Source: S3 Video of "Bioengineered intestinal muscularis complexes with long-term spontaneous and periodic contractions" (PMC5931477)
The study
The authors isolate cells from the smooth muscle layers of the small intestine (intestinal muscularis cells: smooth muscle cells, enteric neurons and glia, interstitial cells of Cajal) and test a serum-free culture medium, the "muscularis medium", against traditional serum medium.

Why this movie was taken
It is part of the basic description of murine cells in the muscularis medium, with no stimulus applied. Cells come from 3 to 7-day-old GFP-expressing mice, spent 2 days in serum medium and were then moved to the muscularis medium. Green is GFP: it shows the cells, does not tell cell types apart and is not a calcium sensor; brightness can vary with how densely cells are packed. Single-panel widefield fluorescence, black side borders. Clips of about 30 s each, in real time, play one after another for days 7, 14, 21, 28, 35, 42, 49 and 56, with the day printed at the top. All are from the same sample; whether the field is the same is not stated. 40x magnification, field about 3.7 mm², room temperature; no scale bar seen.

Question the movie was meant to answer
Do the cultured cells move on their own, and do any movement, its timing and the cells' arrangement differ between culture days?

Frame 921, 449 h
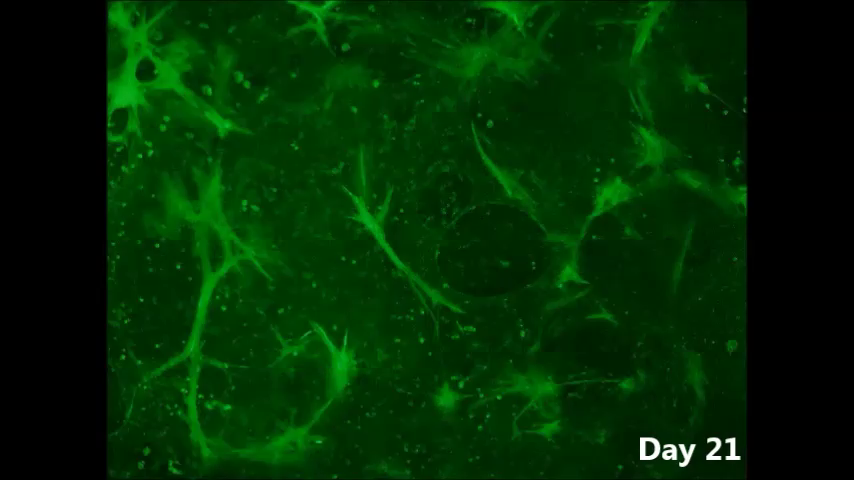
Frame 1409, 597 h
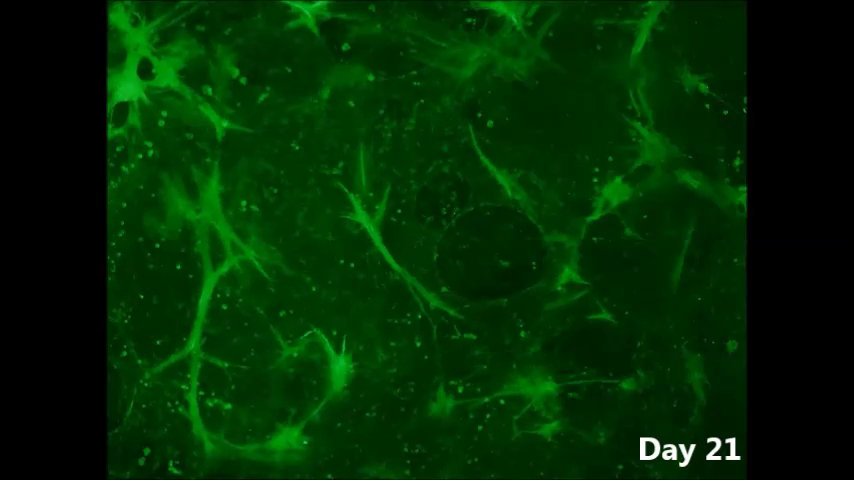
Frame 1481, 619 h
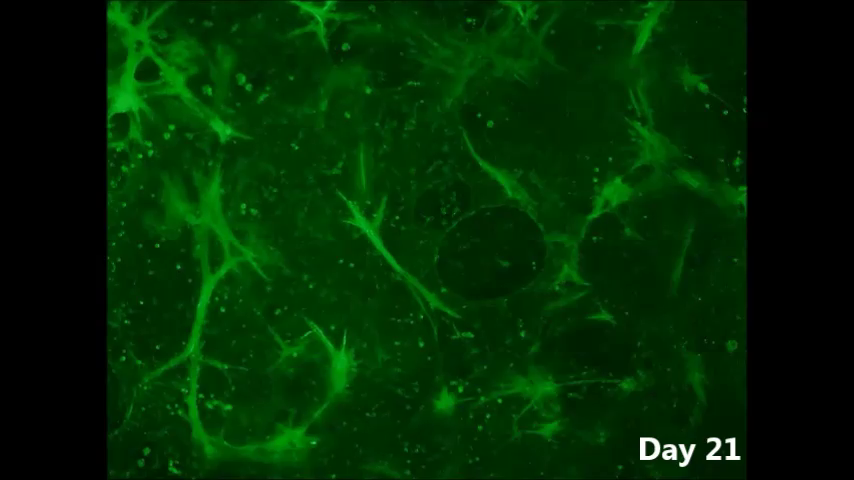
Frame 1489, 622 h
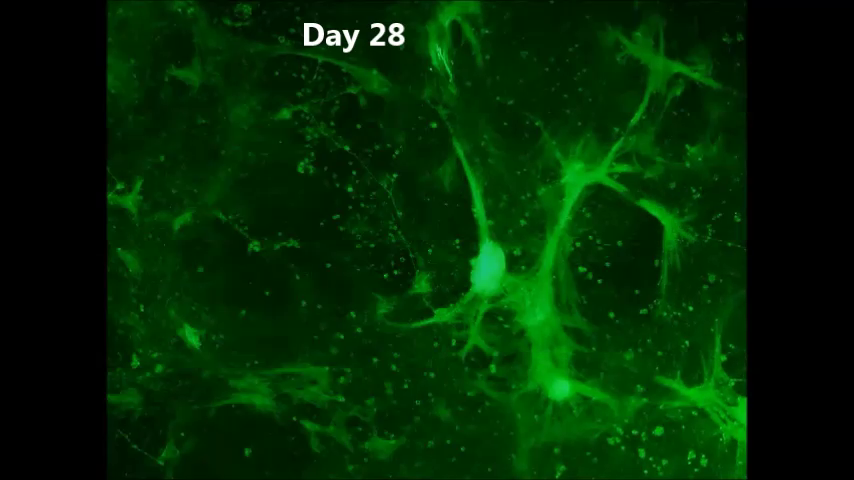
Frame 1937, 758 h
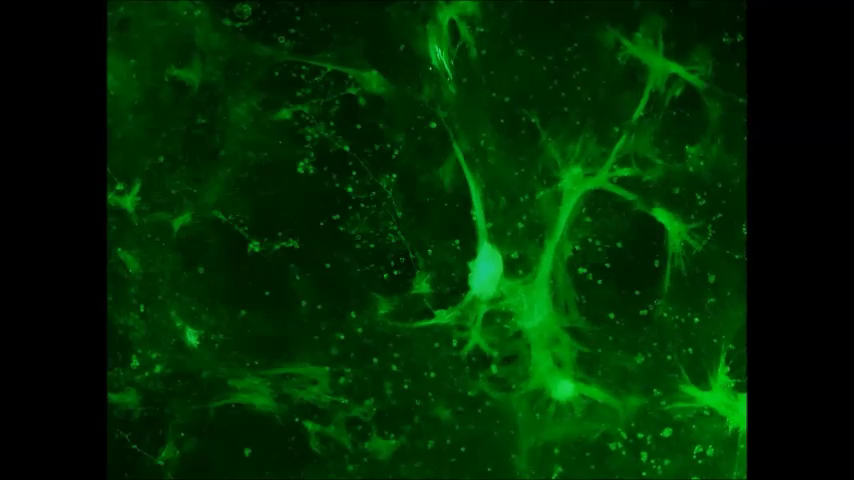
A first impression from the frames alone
Beat intervals often differ by a factor of about two, as if units drop alternate beats of a faster hidden rhythm. The branched cord goes from about 7 s to 3-4 s (day 21). The angular group follows every second trunk beat and then fires every 2.8 s beside a 3 s trunk (day 28). The pair's last interval is half its usual 4.5 s (day 35). The junction's 3 s rhythm is broken by one pause of about 6 s, after which its units restart together (day 42). Seen: these intervals. Established: in cardiac muscle and in slow-wave propagation, a unit near threshold can answer only every second pacemaker cycle. Inference: several units may share a base period of about 2-3.5 s and conduct or reach threshold 1:1 or 2:1, so their different rates would not require different pacemakers. With few beats and estimates by eye, the factor of two could be chance.

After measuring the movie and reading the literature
Some gut muscle clusters skip alternate beats
In cultured mouse gut muscle, one cell cluster on day 28 answered only every second beat, and later every beat, of a rhythm seen in another cluster about a millimetre away, while the trunk between them beat at a slightly slower rate; similar skipping elsewhere is weaker or ambiguous.

Cultured gut muscle clusters in this movie shorten on their own every few seconds. The reader proposed that units whose intervals differ two-fold drop alternate beats of a shared faster rhythm. The decisive tests, calcium or voltage during a skipped beat and cutting the path between clusters, cannot be run here. I measured local shortening by optical flow every 0.47 s.

The intervals are largely as described. The day 21 cord goes from about 7 s to about 3.5 s, then is silent for at least 8 s. The day 35 pair ends with 2.4 s after four intervals of 4.2-4.8 s. The day 42 junction has two roughly doubled pauses, not one.

Day 28 is the clearest case, and changes the story. The lower angular group does not follow the trunk (3.05 s): its beats slide through the trunk's cycle. They hold one phase of the upper-right arm, which beats every 2.79 s about 1 mm away (R=0.98; distance inferred from the stated field size). In two arm beats the group is nearly still by flow (0.21 and 0.03 of a full beat) and in the frames; then it answers every beat. Box brightness does rise at the first skipped beat, probably from trunk pull. This is 1 of 5 slow units tested. The day 21 cord is marginal (p=0.033 among 12 comparisons), and three units show no lock. Coupling, a shared source or two almost equal clocks cannot be separated in 27 s.

Across the movie, 35 of 133 irregular series fit multiples of their shortest interval at p<0.05, where about 7 are expected; 98 do not. The series overlap mechanically, the rate is similar outside the named days, and only about 20 of 85 missing slots are truly quiet. The day 14 trunk (9.1, 5.9, 5.4, 4.4 s) fits no grid. In S2, 16 of 53 series fit, and 4 of 16 units tested keep their own grid, without a common clock. Calcium traces, read by eye, show no 2:1 skipping, and one spot slows gradually.

So a skipped-beat pattern is well seen in one cluster and probable in a minority, but a single shared base rhythm is not supported: distinct steady rhythms coexist in connected tissue.

The paper assigns one Fourier period per cluster; its Fig 1B and S4 Fig histograms have later humps to which skipping could contribute, but that is untested. Dropped waves where coupled pacemakers lose synchrony are described in intact mouse intestine (PMC7494877). What is left is one culture example of a known behaviour.

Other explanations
1. Each unit has its own pacemaker that itself skips or bursts (30%). For: no shared clock in S2, close but not identical day 28 periods, the day 21 cord going silent while the loop continues. Against: constant day 28 phase across skips, though a free oscillator of nearly equal period would also look constant over 27 s.
2. Graded strong/weak beats or neighbour pull counted as missing beats (18% as main account). For: about 65 of 85 missing slots contain at least 0.3 of a beat; day 35 pair has small midway rises; angular brightness rises at 4.2 s. Against: day 28 flow slots 0.21 and 0.03 and the frames; the day 42 pause in series (603,208) is 0.01.
3. Chance or irregular renewal firing (6%). For: day 14 trunk, day 35 left junction, one S13 calcium spot with gradual lengthening; few beats per unit. Against: 35 of 133 and 16 of 53 low p values, weakened but not removed by dependence.
4. Video artefact or dropped frames (1%). Against: other units keep beating during a pause; no duplicated segments.

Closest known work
Nearest paper opened: PMC7494877 (passages). Whole mouse small intestine as coupled ICC oscillators; at frequency steps every few waves terminates (dislocation) and amplitude is least at the dropped wave. Same: adjoining rates, dropped beats, amplitude change at the drop. Left as new: one example in dissociated, reassembled muscularis culture of a cluster passing from 2:1 to 1:1 with a distant cluster past a trunk at another rate.
PMC6131399 (passages): rhythmic engineered intestinal muscle with ICC calcium frequencies; no skipping in the passages read.
PMC4740389 (search abstract only, not opened): weakly coupled oscillator model of ICC networks.
PMC8178324, PMC3123623 (search abstracts only, not opened): synchronisation of cultured heart cells.
PMC5931477 is the source. 2:1 response of excitable tissue is established knowledge.

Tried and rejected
Trunk as driver of the angular group: rejected (R=0.37). One field-wide clock: not supported in S2 sample 2 (3 of 16 units with R>0.8) and excluded on day 28 by two periods. Day 14 trunk and rod as 2:1 followers: no lock in 6 pairs. Day 28 side branch: no significant lock to trunk (p=0.07) or arm (p=0.13). Box brightness for the angular group: set aside because bright material moves through the box, although it shows a rise at a skipped slot. Displacement clusters mix pull with active shortening. Pooled histogram peaks at 1x, 2x, 3x are not used as proof, because the base period was fitted per unit.

